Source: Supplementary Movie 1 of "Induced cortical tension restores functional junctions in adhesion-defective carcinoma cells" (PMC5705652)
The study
The authors work with human colon carcinoma lines, mainly HT29, which make the core cadherin-catenin adhesion proteins but do not organise normal apical junctions. They treat the cells with chemical compounds, including drugs that act on microtubules, and use fixed staining, knockdown and live imaging to study cell contacts and the cell cortex.

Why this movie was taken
It is the live, label-free view of a small HT29 colony exposed to nocodazole, a drug that blocks microtubule polymerisation. Nocodazole (20 µM) was added immediately before the first frame, so there is no untreated period and no control panel. It is a single grey-scale transmitted-light view (the methods describe differential interference contrast optics for this kind of imaging); there is no fluorescent marker, so microtubules and junction proteins are not visible. One frame was taken every 1 min for 95 min. No scale bar or clock is visible in the frames supplied.

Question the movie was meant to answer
Do the shape of the cells, their surfaces and their contacts with neighbours change after nocodazole is added, and if so, how and when?

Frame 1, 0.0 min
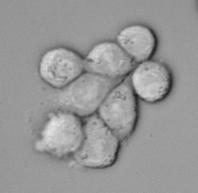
This is a colony of about eight HT29 cells whose cadherins and catenins can link neighbours but, in this line, do not build a normal continuous apical junction belt. In epithelia generally, such a belt couples each cell's cortical actomyosin to its neighbours', so that tension draws the sheet into a compact, smooth-topped layer. Microtubules influence that balance by delivering junction cargo and by holding the RhoA activator GEF-H1 inactive; in other cells, nocodazole frees GEF-H1 and raises myosin contractility. The experiment asks whether losing microtubules changes the cortex and contacts here.

With the drug only just added, this frame is effectively the baseline. The cells adhere as individuals: each keeps its own convex outline, deep clefts mark most borders, and the cells at the edge touch their neighbours over short stretches. The central cell is spread thinly toward the open substrate, whereas the two cells at the opposite edge are rounded, through weak attachment or possibly mitosis. Most free surfaces are smooth, but one rounded cell is already covered in knobbly protrusions, probably blebs, where membrane bulges from a contractile or weakened cortex. That cell may be stressed, dying or finishing division, so its blebbing cannot safely be credited to nocodazole.

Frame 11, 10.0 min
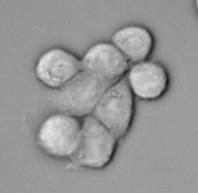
The blebbing cell pulls its surface back in: most of its protrusions are gone by 2 min, and by 5 min it is a smooth, rounded cell that stays so to 10 min. In other cells, a bleb retracts over a minute or two as actin and myosin reassemble beneath the bare membrane, so cortical repair with no new blebs is a reasonable guess here. This recovery makes the earlier suggestion that the cell was dying less likely. The early blebbing may reflect disturbance during drug addition or a passing state such as division, and its loss cannot be credited to nocodazole.

The other cells keep their rounded shapes, clefts and short contacts. The central cell remains spread, and its fainter border with one neighbour may only reflect a focus shift. Nocodazole often dismantles dynamic microtubules within minutes, but any such loss has not yet produced visible colony-wide contraction or contact remodelling.

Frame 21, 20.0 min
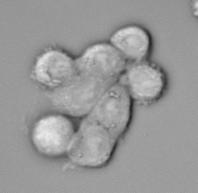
Two cells at the colony edge start to bleb in sequence, probably because rising cortical contractility squeezes membrane away from weak patches of cortex. The rounded cell below the upper edge cell pushes out a few small knobs near 12 min and carries them around much of its free margin by 17-18 min. The end cell, at the other end of the row formed with the upper-middle and upper edge cells, first loses its tapered outline, becoming round by about 16 min, and then grows knobs from 18 min. The delay and spread to a second cell fit nocodazole releasing GEF-H1 to activate RhoA and myosin, as it does in breast carcinoma cells [PMC7399486], though without a control, stress remains possible.

Contacts begin to change too. The cleft between the central cell and its elongated neighbour shortens and fades, as does the border between the two lower cells, suggesting closer apposition, although a focus shift could contribute. Cohesion does not improve everywhere: the smooth, bright round cell draws away from the central cell, and the gap between them widens.

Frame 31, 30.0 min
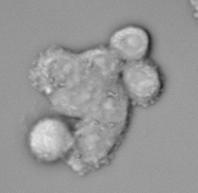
Rounded cells now flatten into their neighbours and form a more continuous mass while their free surfaces bleb, which suggests stronger or broader adhesion acting alongside rising cortical contractility. The end cell flattens against the upper-middle and central cells from 22 min: its bright, domed relief has faded by 24 min, and its notch with the upper-middle cell, which also flattens, is shallow by 30 min. The cleft between the central cell and its elongated neighbour largely disappears. The outer outline changes too, so focus alone cannot explain this, yet the colony's footprint does not shrink. The cells are joining by lowering and widening their contacts rather than by pulling the colony's margin inward.

Blebbing intensifies on the end cell from 22-23 min, and one large bleb seen in the notch at 25 min is gone by 27 min. The lowest cell follows at about 28 min and carries many blebs along its free margin by 30 min. Bleb turnover without visible fragmentation favours an active cortex over cell death. Blebs cluster on free edges, perhaps because contacts brace or repattern the cortex there.

The response remains uneven: the upper edge cell and the bright round cell stay smooth, and the latter remains outside the compacting group.

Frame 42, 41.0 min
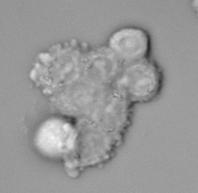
Blebbing now spreads to cells that were quiet, so the cortical response is becoming colony-wide. The upper-middle cell and the elongated cell, both mostly smooth along their free edges at 30 min, bear small knobs from 32-34 min, and the elongated cell's outer margin is studded by 41 min. The end cell pushes out larger blebs, including one beside the notch at 38-39 min that is gone or much smaller at 41 min, consistent with continuing bleb turnover.

Contacts broaden in parallel as cells flatten. The cleft separating the rounded cell across the colony from the main mass closes mostly between 37 and 41 min, while blebs thin along its lower margin and its domed relief keeps falling. Nuclear outlines now show in the end, upper-middle and rounded cells, as expected when cell bodies become lower. The bright round cell, so far left out, roughens on the side facing the lowest cell from about 36 min and shifts against it from 38-41 min. Contractility acting through cadherin contacts could draw it in, though a single cell rolling or relaxing its attachment could look similar. The upper edge cell remains smooth, so blebbing is not required for every cell to stay attached.

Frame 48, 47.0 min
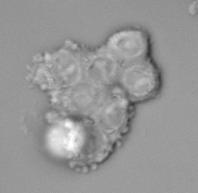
The lowest cell now goes through a full cycle of pressure-driven blebbing. Within one minute (41 to 42 min) a broad, smooth bulge swells from its free margin. It then shrinks over 43-45 min and is gone by 46 min, leaving a rim of small knobs by 47 min. Fast expansion followed by slower withdrawal fits cytoplasm pushing membrane off a weak patch of cortex, then actin and myosin rebuilding beneath it [PMC3989058]. Full recovery argues that this cell's cortex can still repair itself.

Meanwhile the bright round cell keeps moving inward, its roughened face advancing against and probably partly over the lowest cell throughout 41-47 min, while its gap to the central cell narrows. Contractile pull through cadherins could do this, as could rolling on a weakly held base.

The smooth upper edge cell also joins its neighbours by flattening: its domed relief fades, its nuclear outline sharpens, and the notch between it and the rounded cell below becomes shallower, giving the pair a more continuous outer margin. Both stay largely free of large blebs, so flattening and contact broadening are separable locally from vigorous blebbing.

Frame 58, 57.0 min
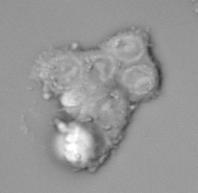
Contraction now reshapes the colony's shared outline, and for the first time its footprint shrinks clearly, by about 6-7% between 47 and 57 min. The scalloped free margin of the elongated and lowest cells straightens by 57 min as blebs thin out, although brief blebs still appear and vanish, one near the elongated cell at 48-51 min and others on the lowest cell at 55-56 min. The margin across the upper-middle and upper edge cells becomes a smooth inward arc. Such edges suggest tension carried from cell to cell, perhaps by linked cortical actomyosin, which this movie cannot show.

The central cell finally gives up its spread edge, which accounts for part of the lost footprint. It starts to thicken at about 55 min, and by 57 min its free side has pulled inward and piled up into a dome, with thin strands resembling retraction fibres beside it. Contractility has probably overcome its substrate adhesion.

The bright round cell extends a beaded, stalked protrusion by 48-49 min, shortens it from 52 min and moves farther over the lowest cell, which also reduces the footprint. The previously smooth upper edge cell now bears small knobs, so its exemption from blebbing was only a delay.

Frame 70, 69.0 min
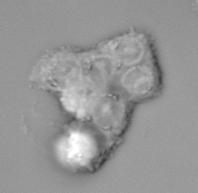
The colony now holds its compact shape while blebbing becomes smaller and more local, as expected if contractility stays high but the cortex is better braced. The end cell withdraws its large blebs by about 61 min, leaving a finely roughened surface that tapers to a point by 67-69 min. The upper edge cell and its rounded neighbour keep a nearly straight shared margin, and the lowest cell still pushes out clustered blebs around 63-65 min before they shrink again.

The central cell continues to round up: its dome thickens, and small knobs cover its free side by 67-69 min, so blebbing follows loss of its spread edge. Its margin now runs into that of the end cell as a smoother concave arc, suggesting shared tension.

The bright round cell repeatedly extends and withdraws a blunt protrusion toward the central cell, but its inward movement stalls. Its cortex remains active, yet contractility has not integrated it into the compact mass.

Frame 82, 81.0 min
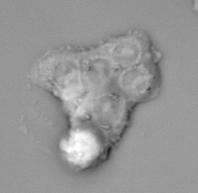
The compaction now reaches the colony's last loose corner, probably because sustained cortical tension acts across contacts that still hold. The central cell loses its knobbly, domed look from 75 min as creases cross its surface, and by 81 min its free margin has smoothed into the concave arc from the end cell. A straight line also sharpens from 70-72 min along the boundary between the end and upper-middle cells and runs toward the central cell; it may be a tightened contact or a surface fold, which no marker here can separate. The concave arc now extends almost to the bright round cell: a dark cleft still separated the two at 79 min, but cell material spans it by 80-81 min. Adhesion or simple overlap could explain this bridge.

The round cell resumes its inward movement, shifting modestly farther over the lowest cell between 75 and 79 min, while blunt blebs appear on its free side at 79-81 min.

Blebbing also persists elsewhere. The rounded cell across the colony bears a broad, thin-edged bulge from about 77 min, and a new bleb breaks its shared margin with the upper edge cell at 81 min. Tension has therefore not abolished local cortical weakness.

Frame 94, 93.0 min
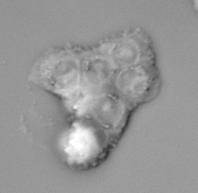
The colony has reached a contracted steady state: its compact outline and cell positions barely change while blebs keep turning over, so cortical tension is probably sustained but balanced by adhesion. The bleb on the margin shared by the upper edge cell and its rounded neighbour stretches into a narrow flap by 83-85 min, then shrinks to small knobs by 91-93 min. The rounded cell keeps its broad, thin-edged bulge throughout, which suggests a stable lamella-like edge or stalled bleb rather than a rapid cycle.

The bridge I described at 81 min was temporary: a dark cleft separates the central and bright round cells again by 83 min and persists to 93 min, favouring overlap or a passing protrusion over a secure junction. The round cell extends a blunt bleb beside this cleft at 87 min, loses it by 89 min and becomes more lobed by 93 min, without further integration. Contacts elsewhere hold, and no cell visibly fragments, so death does not explain the colony-wide response.

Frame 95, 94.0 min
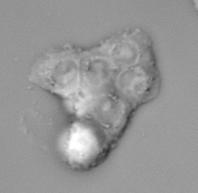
The colony holds its contracted state through the last minute: outline, cell positions and contacts are unchanged, and only the cell surfaces keep remodelling. The bright round cell loses most of the lobes on its free side and becomes smoother, perhaps by retracting blebs, although a small focus shift could soften them too. It still sits against the lowest cell, with the dark cleft separating it from the central cell. The lowest cell keeps small knobs along its margin, and the rounded cell across the colony keeps its broad, thin-edged bulge.

Over the whole movie, blebbing starts at about 12-20 min, cells flatten and join without loss of footprint from about 20 to 40 min, the footprint then shrinks mainly between 40 and 60 min, and the tightened shape persists. That order fits microtubule loss raising cortical contractility, which the existing cadherin contacts turn into cohesion. In the study's companion movie an untreated HT29 colony keeps its clefts and relief over the first hour while a nocodazole-treated one flattens and joins, which supports a drug effect; this movie alone has no control and no junction marker, so it cannot show that apical junctions formed.

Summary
The eight HT29 cells make cadherins and catenins, but at 0 min they sit as separate, convex bodies joined by short contacts. The bright round cell is already blebbing and recovers by 5 min, so that episode cannot be credited to the drug. New blebs appear on the rounded edge cell at about 12 min, on the end cell at 18 min, and on most cells by 41 min. They form mainly on free surfaces, as expected when contractile pressure lifts membrane off weak cortex. From about 20 min the domed cells flatten one after another, clefts close and nuclear outlines emerge, yet the colony's footprint does not shrink. It falls only later, by roughly 12% between 40 and 60 min, as the central cell retracts its spread edge (55-57 min) and the round cell moves over the lowest cell. Shared margins are smooth and concave by 57 min, and the compact shape persists to 94 min with smaller blebs. From other work, microtubule loss probably activates RhoA and myosin through GEF-H1 [PMC7399486]. Existing adhesions could then turn that tension into cohesion, although stronger adhesion or respreading could contribute.

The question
The movie answers it partly. It clearly shows that shape, surface and contacts change, and when. The separate outlines and deep clefts at 0 min give way to blebbing, flattening and partial fusion of outlines at 30 min, closer packing and studded margins at 47 min, and a compact colony at 81 and 94 min. Blebbing leads by several minutes, flattening and joining follow from about 20 min, the footprint shrinks mainly between 40 and 60 min, and the new shape lasts to the end. This movie alone cannot show that nocodazole is the cause, because it has no untreated period or control and covers a single colony. The study's companion movie helps: untreated HT29 cells keep their clefts over the first hour, while treated cells flatten into a continuous sheet. Myosin activation is also outside this movie, though a companion recording of labelled myosin light chain shows it gathering into bright cortical rings and spots, starting in one cell, within minutes of the drug. Nothing here reports microtubule loss or apical junction assembly.

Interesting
1. Cells respond in opposite ways to the substrate. The central cell retracts while most rounded cells flatten, and one gains a thin rim from about 77 min. Contraction may therefore pull a spread cell in while wider contacts flatten others. Respreading after division is less likely as the main cause, since many cells flatten in sequence here and in the treated companion colony but not in the untreated one. The shape change is clear but its cause is uncertain. Traction force microscopy with a membrane label would test this.

2. The round cell climbs over the lowest cell yet never integrates securely; its bridge at 80-81 min is gone by 83 min. It may be mitotic, less adhesive or partly extruded. Confidence in any one cause is low. Live DNA and E-cadherin labels, with a death marker, would separate these.

3. Blebbing starts cell by cell and favours free edges. Cells may differ in contractile threshold, which fits labelled myosin rising in one cell before its neighbours in the companion recording, while contacts may brace the cortex. In another companion movie, an αE-catenin-depleted HT29 cell given nocodazole blebs heavily over its whole surface, including toward its neighbours, whereas the control cell mostly extends actin-rich protrusions toward its neighbours. These are single examples, so I am moderately confident of the bracing idea. Live RhoA reporters, ROCK inhibition and αE-catenin rescue would test it.

